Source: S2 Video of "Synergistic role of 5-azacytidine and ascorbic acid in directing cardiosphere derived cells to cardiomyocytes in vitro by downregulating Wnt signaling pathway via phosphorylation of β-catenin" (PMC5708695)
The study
The authors grow cardiosphere-derived cells (CDCs), progenitor cells obtained from explants of 1-month-old male Wistar rat hearts, and test how 5-azacytidine, alone or followed by ascorbic acid, affects their differentiation and Wnt signalling over 14 days in culture.

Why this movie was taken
It records living CDCs of the combined-treatment group on day 14. These cells received 10 µM 5-azacytidine for 24 hours, then medium with 2% serum and 0.1 mM ascorbic acid every other day from day 2. A companion movie shows this treatment on day 10. This is a single panel of transmitted light without fluorescent markers, so brightness and colour report no molecule. The frames have no labels, clock or scale bar; magnification and frame interval are not stated. The file has 690 frames, of which about 345 are distinct (320 by 240 pixels). The paper does not identify the small dark speck right of centre.

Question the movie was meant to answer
What do the treated cells do on day 14; is there any movement in the culture, and if so where, how often and how is it coordinated?

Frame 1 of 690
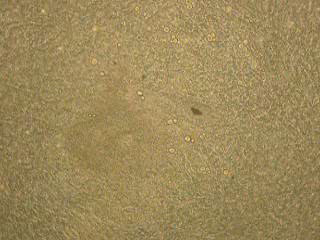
Two weeks after plating, the cardiosphere-derived cells have grown into a crowded, apparently confluent sheet, so any cell that generates force could pull on many neighbours. Fine, closely packed texture fills the field, with swirling alignment in places, but single cell borders are not resolved. Scattered round, refractile bodies are probably loosely attached or dying cells on top of the sheet. The broad, darker, smoother area may be thicker, multilayered tissue or matrix, though uneven illumination could also produce it. The dark speck beside it is unidentified, but can serve as a position marker.

From other work, 5-azacytidine enters the DNA of dividing cells and traps DNA methyltransferases, so methylation falls and silenced genes, including cardiac ones, can reopen. Ascorbic acid supports collagen maturation and TET-driven demethylation, and promotes cardiac differentiation in several stem-cell systems. A functional cardiomyocyte also needs sarcomeres, calcium cycling and excitability; gap junctions spread its excitation to neighbours.

The movie asks whether this machinery works. Beating would appear as brief, repeated displacement with recoil, whereas migration would be slow and would not return. One still frame cannot show either, and the sheet's appearance alone does not establish cardiac identity.

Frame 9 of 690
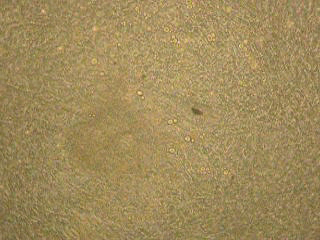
The sheet contracts once and lets go within this short interval. The tissue is already slightly drawn in at frame 1, probably the edge of an earlier beat; it is relaxed at frame 3, clearly shortened at frame 5 and relaxed again by frame 7. At frame 5 the dark speck moves toward the darker, smoother area by almost 1% of the field's width, the round bodies beside it follow by less, and tissue on the area's opposite flank moves toward them. Distant tissue stays put. Drift or a stage knock would carry everything one way, so this is a local pull.

A pull that appears and recoils within two to four frames, with full return, does not look like migration or the slow traction of myofibroblasts. It would suit sarcomeres shortening during a brief calcium rise, with stretched matrix and neighbours springing back, though neither calcium nor sarcomeres are visible. Frame 9 catches the tissue only slightly drawn in. One complete pull does not establish a rhythm.

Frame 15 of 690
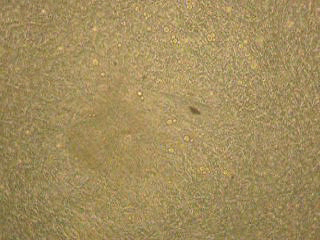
The same part of the sheet shortens again, ten frames after the pull at frame 5. The tissue settles back through frames 11 and 13, then by frame 15 the dark speck has moved toward the darker, smoother area. Round bodies near it follow by less, tissue on the opposite flank moves toward it, and more distant parts stay put. The second pull matches the first in place, direction and approximate size, so the same cells are probably acting again through connected tissue.

Fine strands beside the speck look more distinct, perhaps because they are pulled taut or change height slightly. The abrupt onset, between one distinct image and the next, would suit a calcium rise activating sarcomeres in a group of coupled cells. The interval of ten frames is only an upper limit on the time between beats, because a beat this brief could pass almost unseen and the slightly drawn-in tissue at frame 9 may be part of one. The tissue has not yet recoiled from this second pull.

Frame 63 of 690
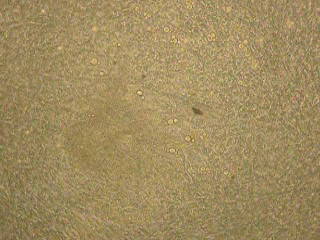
The sheet beats repeatedly and fast. The tissue recoils from the pull at frame 15 by frame 17, and is strongly shortened again at frames 19, 33, 47 and 61. It is caught part-way inward at 29, 43 and 57, slightly inward at 23, 37 and 51, and has relaxed between these and at 63. Each time the dark speck moves toward the darker, smoother area, tissue on that area's opposite flank shifts toward the speck, and distant parts barely move.

Quick, repeated recoil rules out migration and does not suit slow myofibroblast traction. The likeliest source is a group of cardiomyocyte-like cells shortening during calcium transients, with neighbours and matrix springing back as calcium is removed.

The strongest pull returns every 14 frames, with smaller ones at nearly fixed places between. A steady rhythm seen only at every second frame would look like this: a beat about every 4.7 frames, or every 3.5 if the cells run faster, which this sampling cannot separate.

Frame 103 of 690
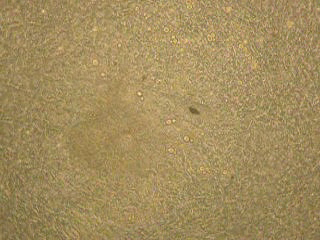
The contractile group keeps the same fast rhythm: it is fully shortened at frames 75, 89 and 103, again 14 frames apart. Between them it is caught part-way inward at 65, 79 and 93 and at 71, 85 and 99, and it is relaxed at intervening frames such as 67, 77, 87 and 101. In the full pulls the dark speck and its neighbouring round bodies move toward the darker area while the opposite flank moves toward them. The pair of round bodies between these flanks hardly moves sideways but dips toward the darker area, and distant tissue stays put, so the pull converges on a zone between the flanks, in or beside the darker area.

The regular repeat of strong and part-way positions is better explained by an even rhythm sampled at shifting points of the beat than by irregular firing: several beats fit into each 14 frames. Recoil within two frames of each full pull implies quick relaxation, probably calcium removal plus elastic return, though real time is unknown.

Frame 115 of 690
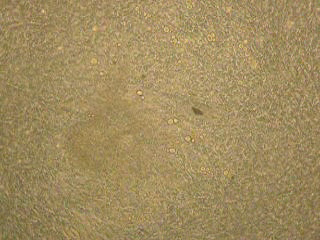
The contractile group relaxes from the beat seen in frame 103, then shortens again. By frame 105 the dark speck and nearby round bodies have sprung back away from the darker area. The tissue is drawn in by about a quarter of a full pull at 107 and about half at 113, with the opposite flank moving in the contrary direction both times, and it is relaxed again at 115.

Recoil within two frames probably reflects cross-bridges detaching as calcium falls, with stretched matrix and neighbouring cells pulling the group back.

The smaller pulls need not be weak beats. They fall where an even beat every 4.7 frames, or every 3.5, would be passing through its rise or fall, and part-way positions of these kinds recurred through the previous cycles. The movie therefore gives no reason here to suppose that calcium release or recruitment has dropped. The group spends well over half of each cycle nearly relaxed, which explains why single glimpses so often find it at rest.

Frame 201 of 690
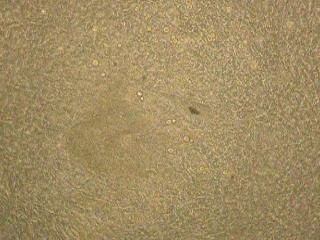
The contractile group beats without a visible pause. It is fully shortened at frames 117, 131, 145, 159, 173, 187 and 201, with part-way positions between them and rest in the frame images either side of each full pull. The pattern repeats every 14 frames with no missed turn, and the full pulls are about equal, so these are separate beats rather than one prolonged contraction. On the slower reading the interval holds about 18 beats; if the cells run at the faster rate, about 25.

The dark speck and its neighbouring round bodies move toward the darker area, the opposite flank moves toward them, and the pair between the flanks dips toward the area as its two bodies realign. Tissue below the area moves up toward it. The motion converges from all sides on the upper part of the darker area, where shortening is strongest, while distant tissue stays nearly still.

Such evenness suggests one dominant pacemaker driving a well-coupled group, with similar calcium release on each beat, though no electrical signal is visible.

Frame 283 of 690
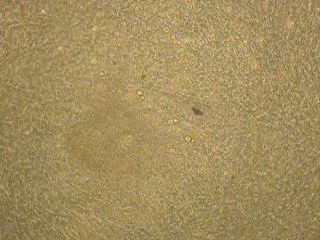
The contractile group stays active, and its pull still relaxes fully after each beat. It is strongly shortened at frames 215, 229, 243, 257 and 271, and again at 225, 239, 253, 267 and 281, which had caught only part-way positions in earlier cycles. With each release the dark speck and nearby round bodies move away from the darker area and the opposite flank moves outward, returning to the same rest positions. Attached cells and matrix therefore behave elastically, without visible creep or tearing.

Two comparable pulls now appear four frames apart where there was one strong and one weaker pull before. Beats have probably not become weaker or doubled: the rhythm has slipped slightly against the 14-frame repeat, so each frame samples a different point of the beat. That slip means the beat interval has changed by well under 1%. Its direction is uncertain, because a slightly slower 4.7-frame rhythm and a slightly quicker 3.5-frame rhythm would look the same.

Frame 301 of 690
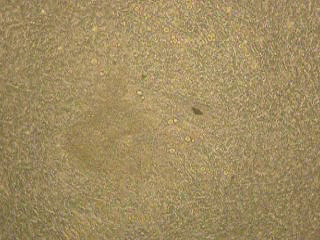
The contractile group beats at least three times in quick succession, with strong pulls at frames 285, 295 and 299. It is relaxed at 283, 287, 293, 297 and 301, and slightly drawn in at 289, where another beat is probably caught near its start or end. In each pull the dark speck and the round bodies beside it move toward the darker area while the opposite flank moves toward them. Both flanks shift in the same image, so any conduction delay across the group is shorter than the sampling can resolve. The strong pulls are similar in size, suggesting similar calcium release and recruitment.

The full recoil between 295 and 299 shows that a whole relaxation and a new shortening fit within four frames. There is no resting pause here beyond the normal interval between beats, and the order of the pulls fits the same even rhythm as before. Spontaneously depolarising, pacemaker-like cells probably start each beat, though no electrical signal is visible.

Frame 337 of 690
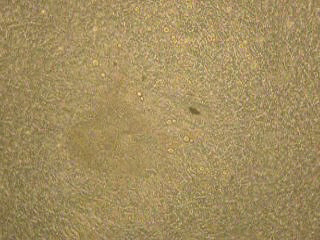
The contractile group keeps its even beat through a change of focus. It is strongly shortened at frames 309, 323 and 337, about half-way inward at 313 and 327, and about a third at 333, with relaxed images between. In each pull the dark speck and its neighbouring round bodies move toward the darker area while the opposite flank moves toward them. The half-way positions fit the expected rise or fall of full beats, so they do not point to weaker calcium release, and the interval contains no missing beat or true pause.

The many extra round bodies at 307 and 309 are not cells detaching: they appear as the sheet's texture blurs, and fade by 313 as it sharpens again, in step with the focus rather than with the pull. They probably lie loosely attached above the sheet. The beat at 309 is visible in the altered focus and again involves both flanks, so the movement does not depend on the focal plane.

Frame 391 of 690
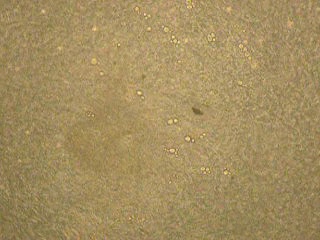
The contractile group beats throughout this interval. It is strongly shortened at frames 347, 351, 361, 375, 385 and 389, part-way inward at 365 and 371, and relaxed at many frames between and at 391. The largest pulls match those seen before, and the opposite flank still moves toward the speck as the speck moves toward the darker area. The full pull at 361 and the half-size one at 365 are two beats of the same even series, separated by relaxed tissue at 363.

The focal plane changes between 355 and 361 and the new focus persists, while the speck goes on moving in and out, so refocusing does not explain the pulls. The same extra round bodies seen at 307 reappear sharp in place as the sheet's texture blurs, which supports their position at a different level, probably on top.

The rhythm has drifted a little further from the 14-frame repeat, toward 4.75 frames per beat on the slower reading or 3.46 on the faster, without skipping.

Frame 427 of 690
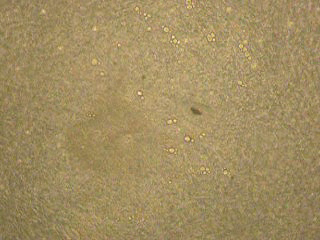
The contractile group continues without pause: it is strongly shortened at frames 399, 413 and 423, about half-way inward at 409, and more than a third inward at 403 and 427. The tissue is relaxed at frames such as 397, 401, 411, 421 and 425. In these pulls the dark speck and its neighbouring round bodies move toward the darker area while the opposite flank moves toward them, so the same coupled region is working.

The pulls at 403 and 409 belong to different beats, since the tissue is almost relaxed at 405 and 407. Those at 409 and 413 are also separate, with full relaxation at 411. The part-way positions fit the rise or fall of beats in the same even rhythm.

Both flanks return to their earlier rest positions after each beat, so hundreds of frames of repeated loading have not visibly stretched or loosened the sheet. The tethering tissue is therefore strong and springy enough to reset the group before each new calcium transient.

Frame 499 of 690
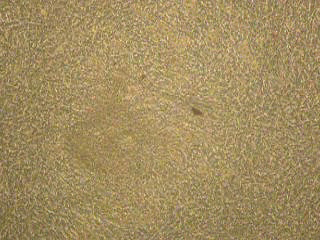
The contractile group beats on through this interval, with no quiet spell. It is strongly shortened at frames 437, 447, 461, 471 and 481, and somewhat less so at 457, 491 and 495, with half-way or smaller pulls at 433, 451 and 485 and full relaxation between. About 15 beats fit the interval on the slower reading of the rhythm, about 21 on the faster. At 499 the tissue is almost at rest.

Focus moves from above the sheet into it between 427 and about 445. The round bodies fade as the sheet's own texture sharpens, which supports their position on top. Both flanks still move toward the darker area together in the new plane, so the contraction involves the sheet itself and not only bodies lying on it.

Fine strands running from the speck toward the darker area are now sharper. They are probably aligned cells or collagen that could transmit the pull, although focus alone explains their clarity. The interval between beats goes on drifting slightly, but no beat is skipped.

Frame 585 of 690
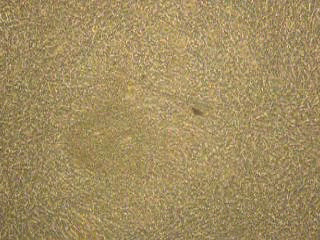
The contractile group beats steadily: it is strongly shortened at frames 505, 515, 529, 539, 549, 559, 573 and 583, with smaller, part-way pulls between and at 569, and relaxed at 585. Full pulls often fall ten frames apart now, where they fell 14 apart early on. This does not mean longer pauses or stronger beats: it reflects a small drift of the rhythm against the sampling, to about 4.9 frames per beat on the slower reading, or 3.4 on the faster. About 18 or 25 beats, respectively, occur here without a gap.

The sheet's texture on the opposite flank moves toward the speck with each pull, and the centre of convergence stays in the upper part of the darker area. The attached tissue recoils to the same place every time.

Whether the pacemaker is slowing by a few per cent or quickening by a few per cent cannot be decided. Cooling, medium change or handling could cause either, and a small drift in camera timing could imitate both.

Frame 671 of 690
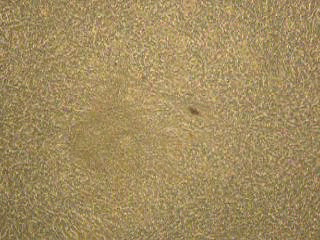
The contractile group is still firing evenly near the end of the recording. It is strongly shortened at frames 593, 603, 617, 627, 637, 647, 661 and 671, with part-way positions such as 613 and 657 between, and relaxes after each. The tissue is back at rest at 659, between the pulls at 657 and 661, and at 669, just before 671, so these are separate beats and not one prolonged contraction. Although the round bodies are out of focus, the texture of the opposite flank still moves toward the speck in time with it, so both sides converge as before.

The full pulls are as large as in the first part of the movie, so the group shows no sign of fatigue or of losing cells from the beat.

Across the movie, one local, probably coupled group beats in a steady rhythm while distant tissue stays nearly still. This suggests that some treated cells have working contractile machinery by day 14, but the movie has no untreated comparison and cannot credit either drug.

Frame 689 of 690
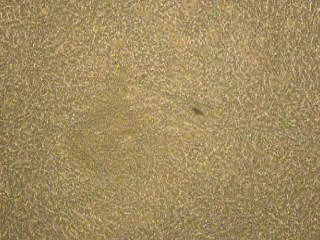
The contractile group completes its last beats as the recording closes. The tissue is fully shortened at frame 671 and has recoiled by 673, is slightly drawn in at 675, fully shortened again at 681, relaxed by 683, about a third inward at 685, and relaxed at 689. Recoil within two frames is expected if calcium is cleared quickly while stretched cells and matrix restore the shape. The two full pulls are equal, suggesting the same recruitment each time.

The ten frames between them are not one beat interval. The slight pull at 675 shows another beat caught near its edge, and the spacing matches two beats at about 4.9 frames each, or three at about 3.4. The partial pull at 685 and the rest at 689 also fall where this rhythm predicts, so the beating ends as evenly as it ran.

In both full pulls the opposite flank moves toward the speck in the same image, and the sheet's far regions do not visibly follow, so the beat remains local and coordinated across the group.

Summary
By day 14 the treated cardiosphere-derived cells form a crowded sheet in which one local region contracts and recoils in a fast, even rhythm from the first frames to the last. The likeliest source is a group of cardiomyocyte-like cells, probably joined by gap junctions, whose sarcomeres shorten during calcium transients; no calcium, sarcomeres or voltage are visible. Attached cells and matrix carry the pull and probably help restore the shape.

The first clear pull is at frame 5, and others follow at 15 and 19. From 61 to 215 a full pull recurs every 14 frames (75, 89 and 103, for example), with part-way pulls between. Later the pattern slips, so that full pulls often fall ten frames apart (505 and 515; 671 and 681). This is a small drift of a steady rhythm, not pauses: 427 to 499 contains as many beats as other stretches. Full pulls keep a similar size, moving the dark speck by about 1% of the field's width, and rest positions barely change, so the sheet shows no visible creep or tearing.

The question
The movie answers most of it. The culture moves: brief, reversible contractions converge from all sides on the upper part of the darker area, while distant tissue stays nearly still (frames 1, 103 and 301; 671 to 689). Shortening extends over the darker area and out to about the speck, roughly two-fifths of the field's width, with slight stretching around it. The rhythm is even, with no skipped beat. Because only every second frame is a new image, two rates fit equally well: a beat every 4.7 frames at first and 4.9 at the end (about 145 beats), or every 3.5 and then 3.4 frames (about 200). Part-way pulls are ordinary beats caught on their rise or fall. Both flanks move together to within about a twentieth of a beat wherever the motion is large enough to time, and still do so late in the movie, which suggests one coordinated group. Passive dragging of some of its cells remains possible. Without controls, the movie cannot credit either drug.

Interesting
1. Only one region visibly pulls. It could be a differentiated cluster, thicker tissue that favours differentiation, or cardiomyocytes carried over from the explant. Lineage tracing in mouse outgrowths argued against carry-over with an established method [PMC2745677], but did not test this culture. I am confident of the location, not of its origin. Staining for cardiac troponin and α-actinin, with lineage tracing of the starting cells and untreated controls, would test this.

2. The group beats far more often than in the day-10 companion, where brief pulls are separated by 38 to 88 frames of near rest, about 58 on average. That movie's legend gives one beat per four seconds. If both files run at the same frame rate, the day-14 group beats about three or four times per second. Maturing pacemaker activity and better coupling could explain the change, but so could a different field, temperature or playback speed. Confidence in the real rate is low; timed, high-speed recording of the same field on both days would settle it.

3. The beat interval drifts by about 4 to 5%, slower on one reading of the rate and quicker on the other, and flanking tissue recoils elastically each time. Temperature or camera timing could cause the drift. Recoil is clear, but a collagen role, perhaps increased by ascorbic acid, is a guess. Traction-force microscopy combined with fast calcium imaging, before and after a gap-junction blocker, mild collagenase or a local cut, would distinguish active from dragged cells.

